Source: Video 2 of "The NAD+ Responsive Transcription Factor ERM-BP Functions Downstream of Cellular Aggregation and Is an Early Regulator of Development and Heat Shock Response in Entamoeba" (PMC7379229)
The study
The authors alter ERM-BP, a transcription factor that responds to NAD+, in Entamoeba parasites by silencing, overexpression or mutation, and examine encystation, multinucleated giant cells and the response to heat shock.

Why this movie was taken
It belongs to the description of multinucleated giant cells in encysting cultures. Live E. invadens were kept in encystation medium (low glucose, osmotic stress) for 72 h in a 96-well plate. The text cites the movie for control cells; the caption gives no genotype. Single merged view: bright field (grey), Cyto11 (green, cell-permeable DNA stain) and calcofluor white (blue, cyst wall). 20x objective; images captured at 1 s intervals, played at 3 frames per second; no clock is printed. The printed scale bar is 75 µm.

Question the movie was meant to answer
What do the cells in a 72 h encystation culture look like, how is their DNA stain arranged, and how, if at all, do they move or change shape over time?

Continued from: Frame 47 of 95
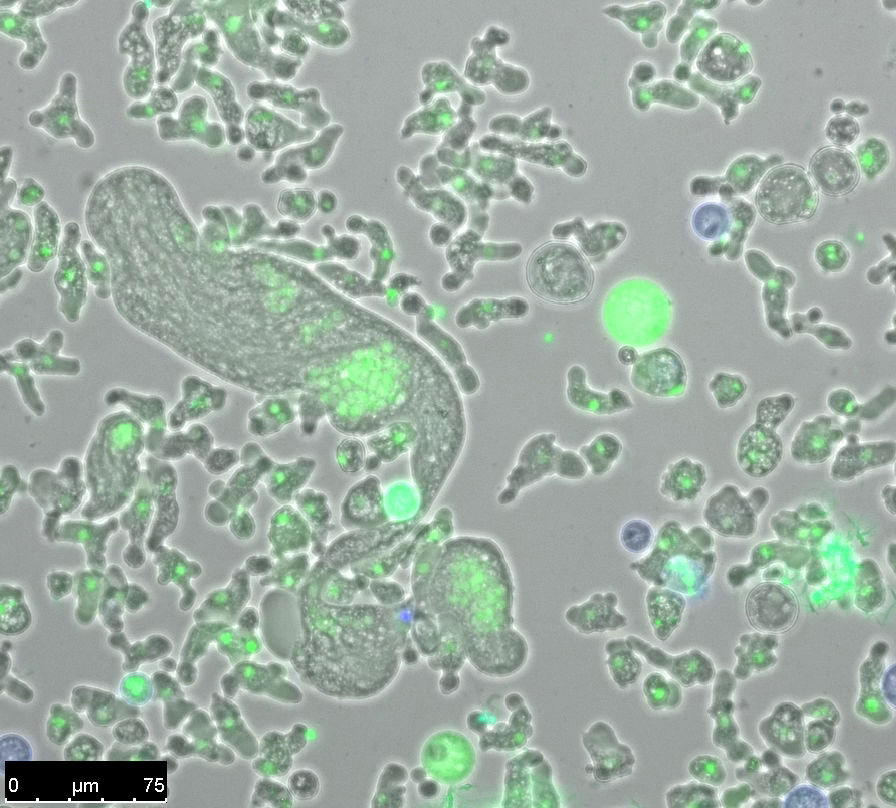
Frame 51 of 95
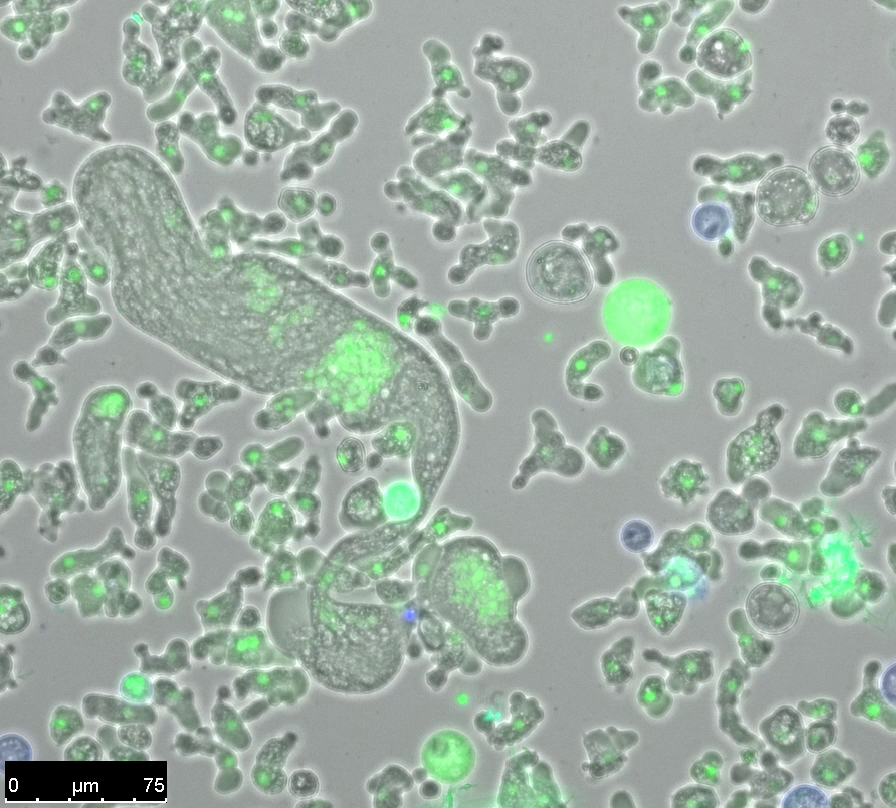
The giant cell keeps flowing into its redirected lobe, whose tip gains about 12 µm in 4 s (roughly 3 µm/s) as the bend recedes a few micrometres. The main probable nuclear cluster, parked for some 15 s, now creeps forward again at 1-2 µm/s with its lumps still packed. This argues against permanent anchoring: loose lodging or weak local flow fits better. The spot group ahead runs at 3-4 µm/s and gains on the slower patch in front, so transport remains uneven.

At the broad rear, the outer margin draws in about 6 µm, but its clear bulge stays granule-free, more like a stalled bleb than a new front. The neighbouring lobe swells a clear bulge on its side within about 1 s, then holds it while its Cyto11 patch barely moves. Probably the membrane detached or the cortex yielded locally, without drawing in bulk cytoplasm. In contrast, the smaller granular cell carries its cluster at its advancing end, gaining about 13 µm. No fusion is visible.

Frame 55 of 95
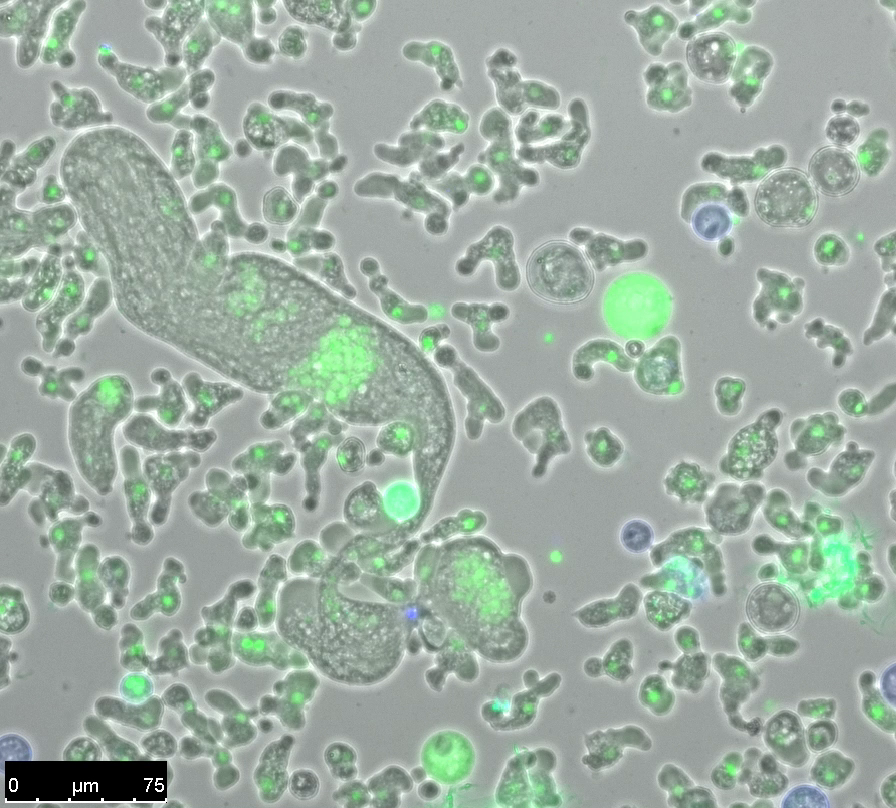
The giant cell is still advancing, but its front and nuclear cargo now move at nearly the same rate. The tip gains about 10 µm in 4 s (roughly 2.5 µm/s), while the main Cyto11 mass, the spot group ahead and the outer-side patch in front of it all travel at about 2 µm/s. The mass has thus largely caught up with the flow, which further weakens permanent anchoring. Its packed lumps, each about 4-5 µm, are a plausible size for individual nuclei. A separate, foremost faint patch, already inside the lobe along its inner side, is slower at about 1.5 µm/s, probably in slower cytoplasm near the cortex. Behind the bend, the limb thins further beside the stationary sphere, so supply from the rear may be limiting the advance.

A small amoeba wedges into the notch where the giant's lobe turns, and its Cyto11 spot comes to overlie the giant's margin. Part of its outline persists, so overlap is likelier than fusion, though early engulfment cannot be excluded.

The neighbouring lobe's clear bulge spreads around its margin as its Cyto11 patch stays put, again suggesting local cortical yielding.

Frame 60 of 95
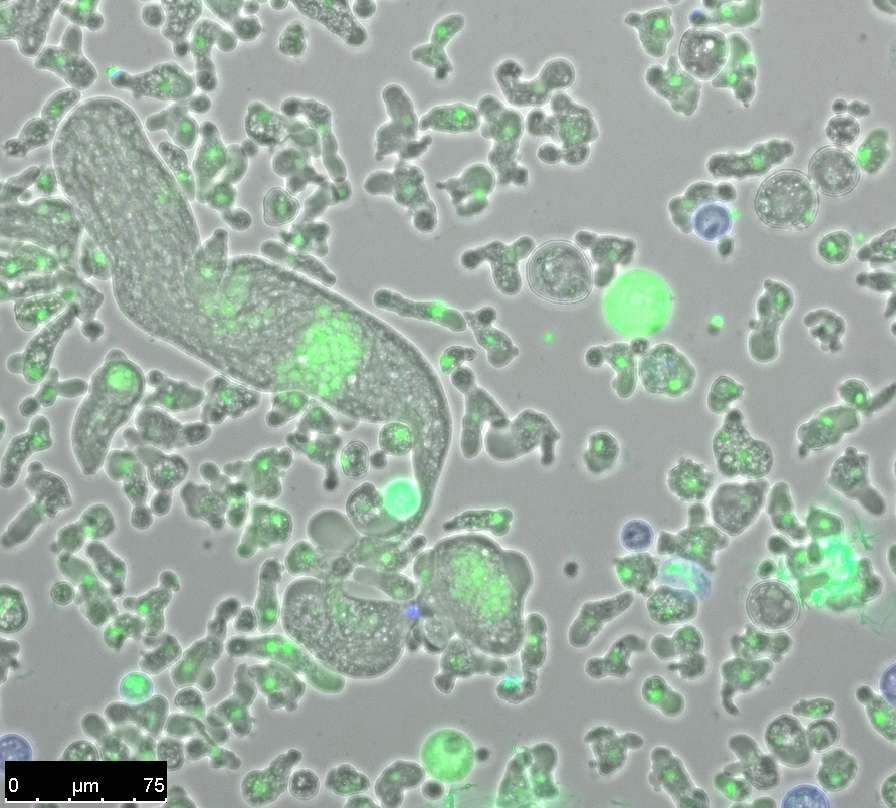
The giant cell keeps extending, and its front again outpaces its largest cargo: the blunt tip gains about 15 µm in 5 s (roughly 3 µm/s), while the main probable nuclear cluster creeps at about 1.5 µm/s and the spot group ahead at about 2-2.5 µm/s. The near-match in speed seen just before was therefore brief. The spot group closes up to the outer-side patch in front of it, and together they press into the inner corner where the arm turns. Cargo that came from the rear is thus joining cargo already in the arm. The foremost faint patch, in the lobe beyond, creeps at about 1 µm/s. Cytoplasm near that inner wall is probably slow, with fluid and small granules passing along the rest of the arm.

The amoeba wedged in the notch keeps its pointed outline outside the giant, and its Cyto11 spot shifts only a few micrometres as the giant's spots approach it. A nucleus already inside would probably drift with them, so overlap now looks likelier than fusion or engulfment.

The broad rear largely loses its clear bulge, with granules now reaching close to the margin, as expected if a bleb is retracted or refilled. The neighbouring lobe's margin also smooths while its Cyto11 patch holds still.

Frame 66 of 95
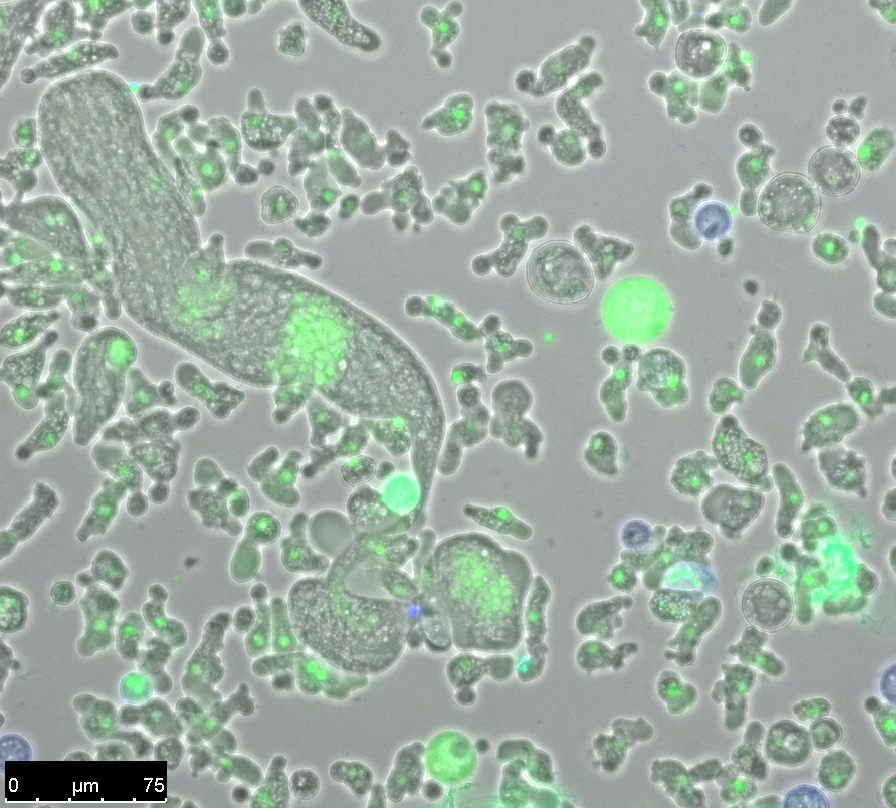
The giant cell keeps flowing forward, but its front moves faster than its probable nuclei. The leading tip gains about 15 µm in 6 s (roughly 2.5 µm/s), while the spot group travels at about 2 µm/s and the main cluster and foremost faint patch at just over 1 µm/s. The spot group and the older patch it caught up with now merge into one rounder mass at the inner corner, probably because cargo entering slow cytoplasm piles up there while small granules stream past along the arm.

The bend recedes only a few micrometres and the limb beside the sphere thins to about 3-4 µm. The sphere, until now nearly still, shifts 2-3 µm toward the giant's body, so the thinning limb probably pulls on it. A granular band still curves into the slightly shrinking rear, favouring continued connection through a narrow neck.

The smaller granular cell moves as a unit: front and rear both shift about 11-13 µm, with its Cyto11 cluster staying at the front. Retraction at its rear thus roughly matches advance.

The notch amoeba's spot stays nearly fixed as the giant's group reaches it, again favouring overlap; no fusion is visible.

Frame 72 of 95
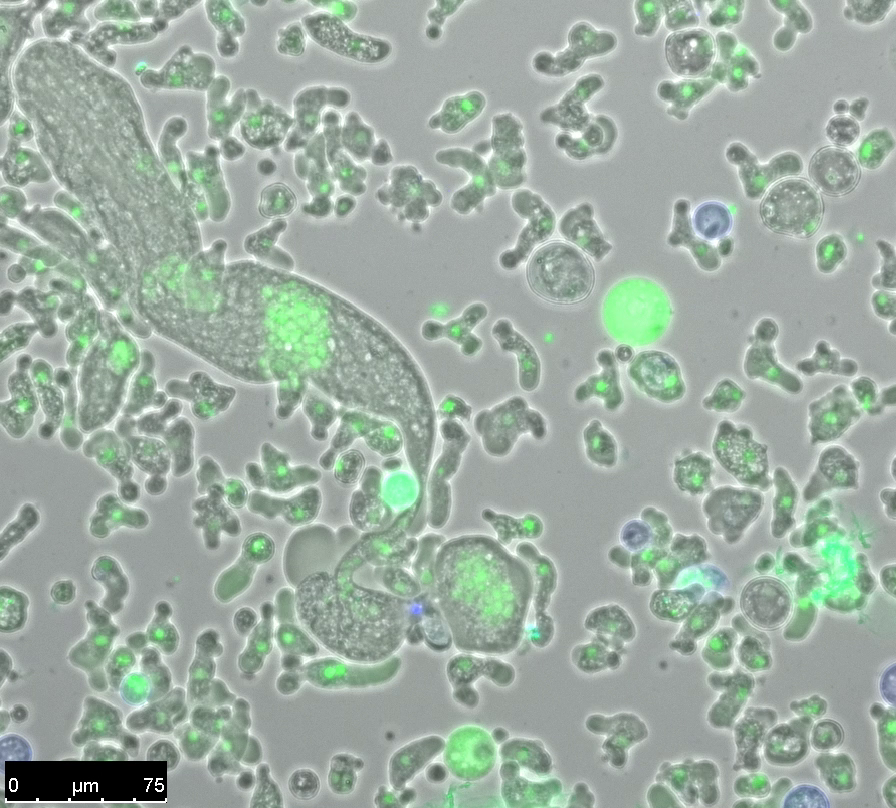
The giant cell is now carrying its cargo around the turn rather than letting it pile up there. The spot group moves about 13 µm in 6 s (roughly 2 µm/s), losing its rounded form as it stretches from the inner corner toward the arm's outer side, so the gathering seen earlier was temporary. Stretching is what shear would do to a loosely held group. The main Cyto11 mass follows at nearly 2 µm/s with its lumps still packed, implying stronger crowding or binding among these probable nuclei. The tip still leads at about 3 µm/s, with granules streaked along the lobe.

The notch amoeba's spot stays almost fixed while the giant's group slides past it, the best evidence yet for overlap rather than fusion.

The broad rear draws in by several micrometres, and a narrow granular strap is now traceable past the stationary sphere into it, favouring a continuing, if thin, supply. A clear bulge enlarges beside that strap, but its owner is uncertain. The smaller granular cell's front and cluster stall while its rear shortens slightly.

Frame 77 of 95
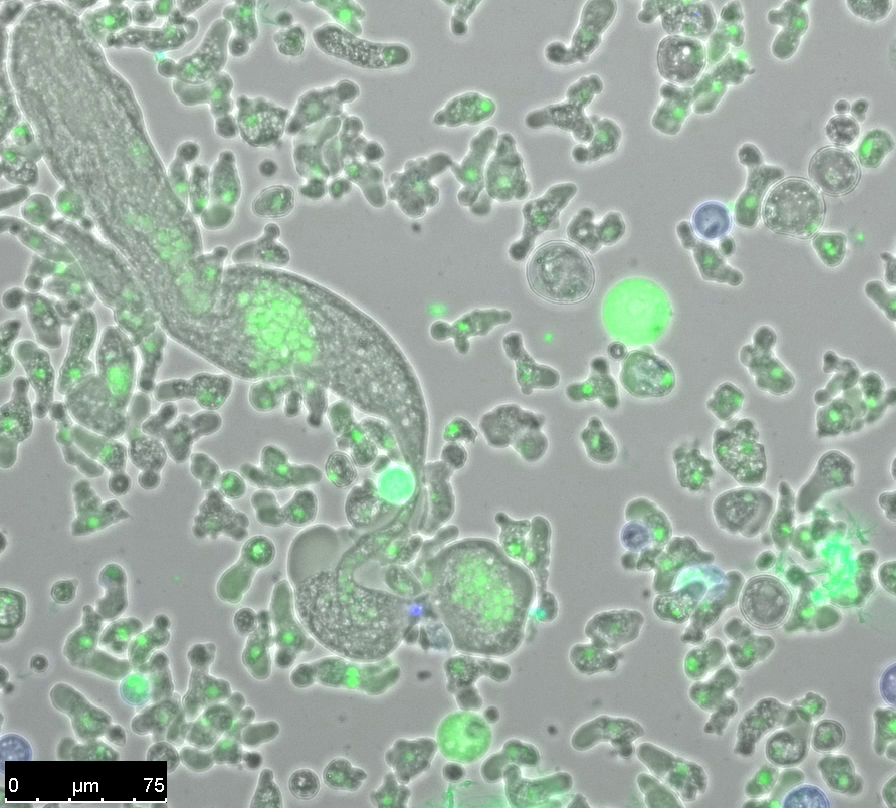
The giant cell keeps pouring into its leading lobe, now slightly faster: the tip gains roughly 20 µm in 5 s (about 4 µm/s), while the outer bend recedes about 5 µm. Flow around the turn draws the spot group from lying across the arm into a trail along the lobe. Its leading spots move at about 4-5 µm/s and its rear at under 2 µm/s, the stretch expected of loosely held cargo entering faster cytoplasm. The main Cyto11 mass follows at just under 2 µm/s with its lumps still packed, so its probable nuclei resist this shear. The foremost patch still creeps at about 1 µm/s, and the group closes on it.

A smaller cell nearby, probably the granular one followed earlier, swells at its former rear, and its Cyto11 cluster then shifts about 10 µm toward that end. This could be a flow reversal after its front stalled, although overlap with another cell is possible. The notch amoeba's spot remains nearly fixed; no fusion is visible.

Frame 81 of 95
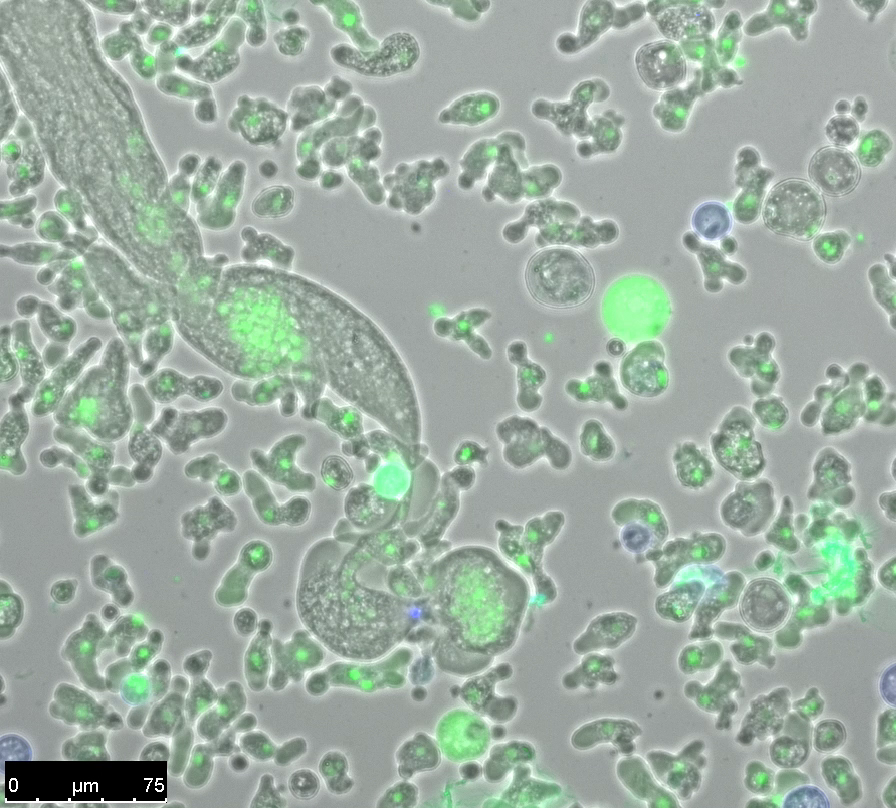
The giant cell appears to break from its broad rear. The limb had tapered to a strap about 2 µm wide beside the sphere; within one second, about halfway through this interval, it comes to end in a wedge there instead of continuing past it. Directly at this spot a small amoeba squeezes across the neck, overlapping the limb's end. In the same second a clear, granule-free lobe opens beside the strap and fills the space the limb had occupied. It could be a bleb of the strap released by the break, or a neighbouring amoeba's pseudopod. Below it the strap remains joined to the rear, which keeps its own faint Cyto11 spots. Nearby trophozoites are known to converge on and sever such bridges between dividing giant cells (PMC6079502). Overlap could still hide a fine thread.

Forward flow continues, though the leading tip has left the field. The spot group travels about 13 µm up the lobe (roughly 3 µm/s), its leading cluster separating from a trailing string, and closes on the foremost patch, which creeps at about 1 µm/s. The main Cyto11 mass follows at about 1.5 µm/s, still tightly packed. The sphere shifts about 3 µm in the same direction.

The rear's large clear bulge shrinks as granules approach the margin, consistent with bleb refilling, while the neighbouring lobe quickly puts out a new one. The smaller granular cell's cluster moves another 20 µm or so toward its swollen former rear, in uneven steps, while the opposite end narrows to a point: a genuine polarity reversal.

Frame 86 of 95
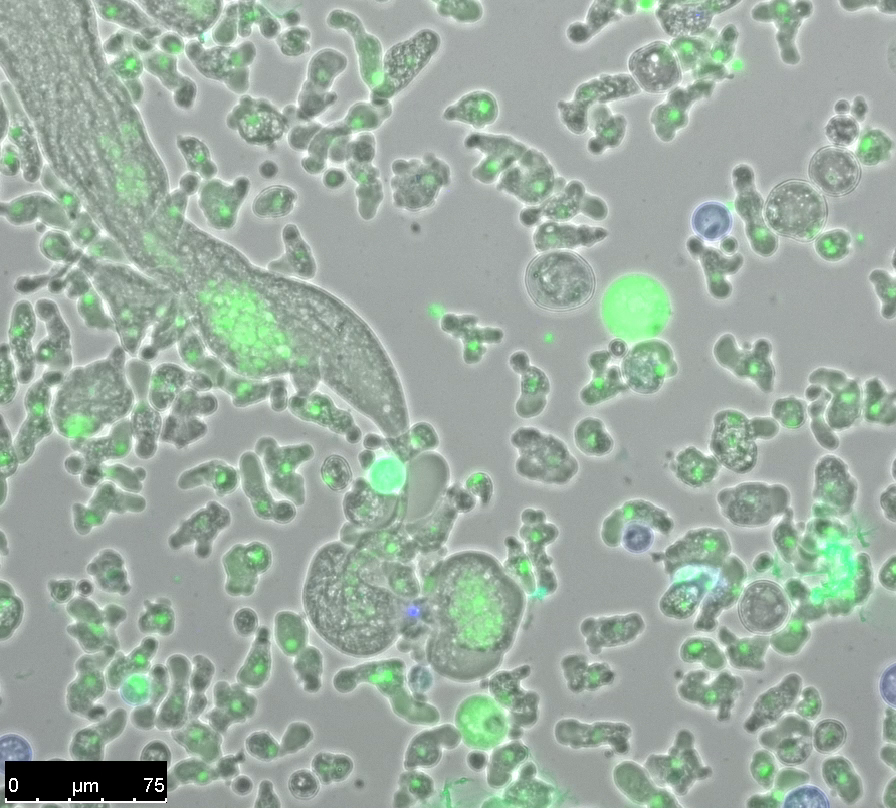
The giant cell now ends in a blunt tail. By about 3 s into the interval a small amoeba lies right across the former neck: the limb stops at a sharp margin against it, and no granules can be followed through it to the strap beyond. This strengthens the case for separation, apparently helped by an amoeba crossing the bridge. A thin strap still runs past the sphere from the rear, pressed by the clear lobe, which swells further. The sphere shifts another 3 µm, so it is still being dragged.

A similar crossing happens at the turn. The notch amoeba slides across the giant's arm, its outline spanning it for a few seconds, and carries its Cyto11 spot out on the inner side. The spot moves against the giant's stream, so that amoeba lay over or under the giant and had not fused. As its trailing end leaves, the outer notch smooths within about a second. A second amoeba meanwhile wedges in from the outer side.

Beyond the turn, the spot group's leading part moves about 20 µm in 5 s but slows as it nears the foremost patch, still creeping at about 1 µm/s. The main probable nuclear cluster advances at just under 2 µm/s and tapers toward the turn, its lumps still packed, so it deforms without scattering.

The smaller granular cell carries its Cyto11 cluster to its new end within 2-3 s, then stalls as its pointed end withdraws and the cell rounds up. Its reversal has not yet become sustained crawling.

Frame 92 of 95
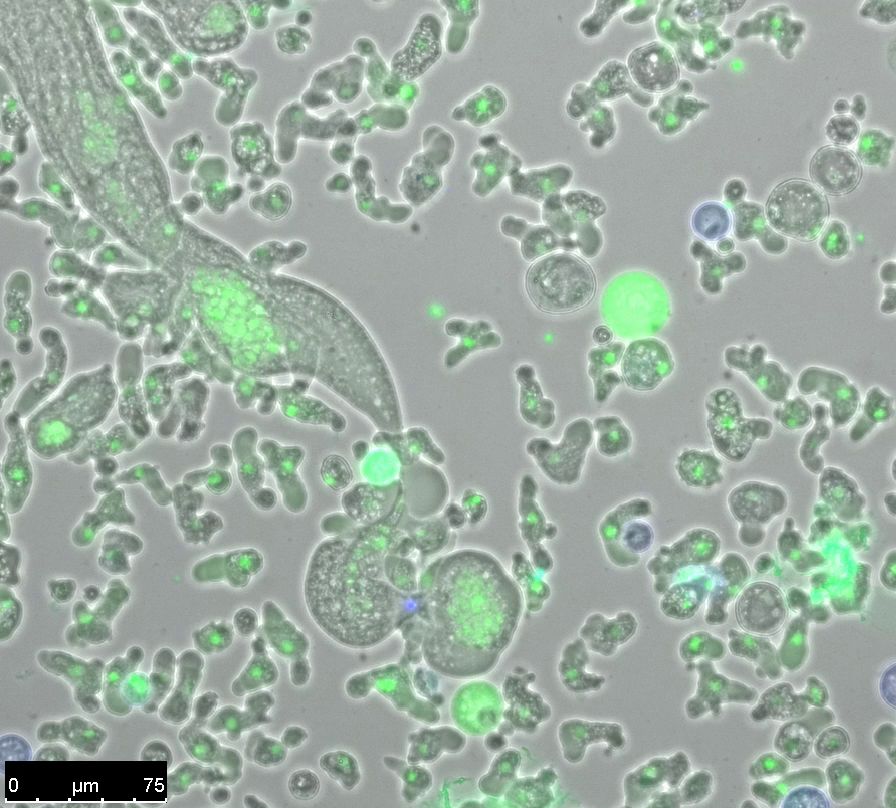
The giant cell and its former rear now look like two bodies. The giant's tail stays blunt against the amoeba lying across it. On the other side, the strap past the sphere fades, and its granular part ends in a rounded stump by the end of the interval, as expected of a severed bridge drawing back. A hidden thread cannot be excluded, and the sphere still moves 5 µm with the tail, its fastest drift so far, so it may stick to the retracting limb or the amoeba there. The rear rounds up, keeping a line of faint Cyto11 spots, so both parts probably hold nuclei.

The giant keeps drawing its loosely held cargo into the leading lobe and leaving the packed cluster behind. The spot group's trailing part streams beyond the turn at about 5 µm/s, while its brighter leading part moves at about 4 µm/s. The foremost patch can no longer be told apart from this group, so its nuclei may have been picked up by the faster flow. The main probable nuclear cluster slows to roughly 1 µm/s, with its lumps still packed.

The smaller granular cell elongates again: its new front and Cyto11 cluster both advance about 11-12 µm, fastest at first, so its reversal now produces real forward movement. No fusion is visible.

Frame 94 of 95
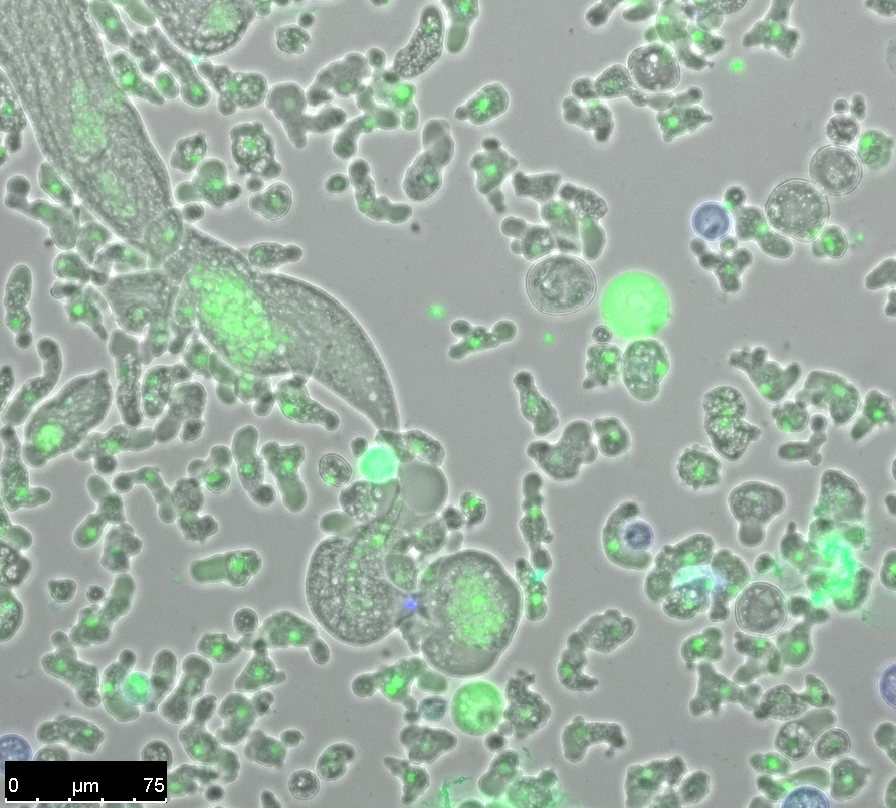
The giant cell keeps streaming, but its loosely held cargo is slowing again. Over 2 s, both parts of the spot group move at about 3 µm/s, so the trailing part has lost the roughly 5 µm/s burst that carried it away from the turn, probably because it has reached wider, slower cytoplasm. The main probable nuclear cluster creeps at just under 1 µm/s with its lumps packed.

The second amoeba at the turn, which wedged in after the first crossed, now shows a complete rounded outline around its Cyto11 spot where it overlies the giant's arm. This is strong support for overlap rather than fusion or engulfment.

The smaller granular cell's front, cluster and rear all shift about 3-4 µm, so it now crawls as a unit in its reversed direction. The sphere still moves about 1 µm. The limb's blunt tail and the rounded stump of the rear's strap stay apart, with the crossing amoeba and clear lobe between them, so separation remains the best reading although a hidden thread cannot be ruled out.

Overall, this giant redistributes its DNA-stained clusters by uneven streaming within seconds and apparently pinches off its rear; how it became multinucleated is not shown.

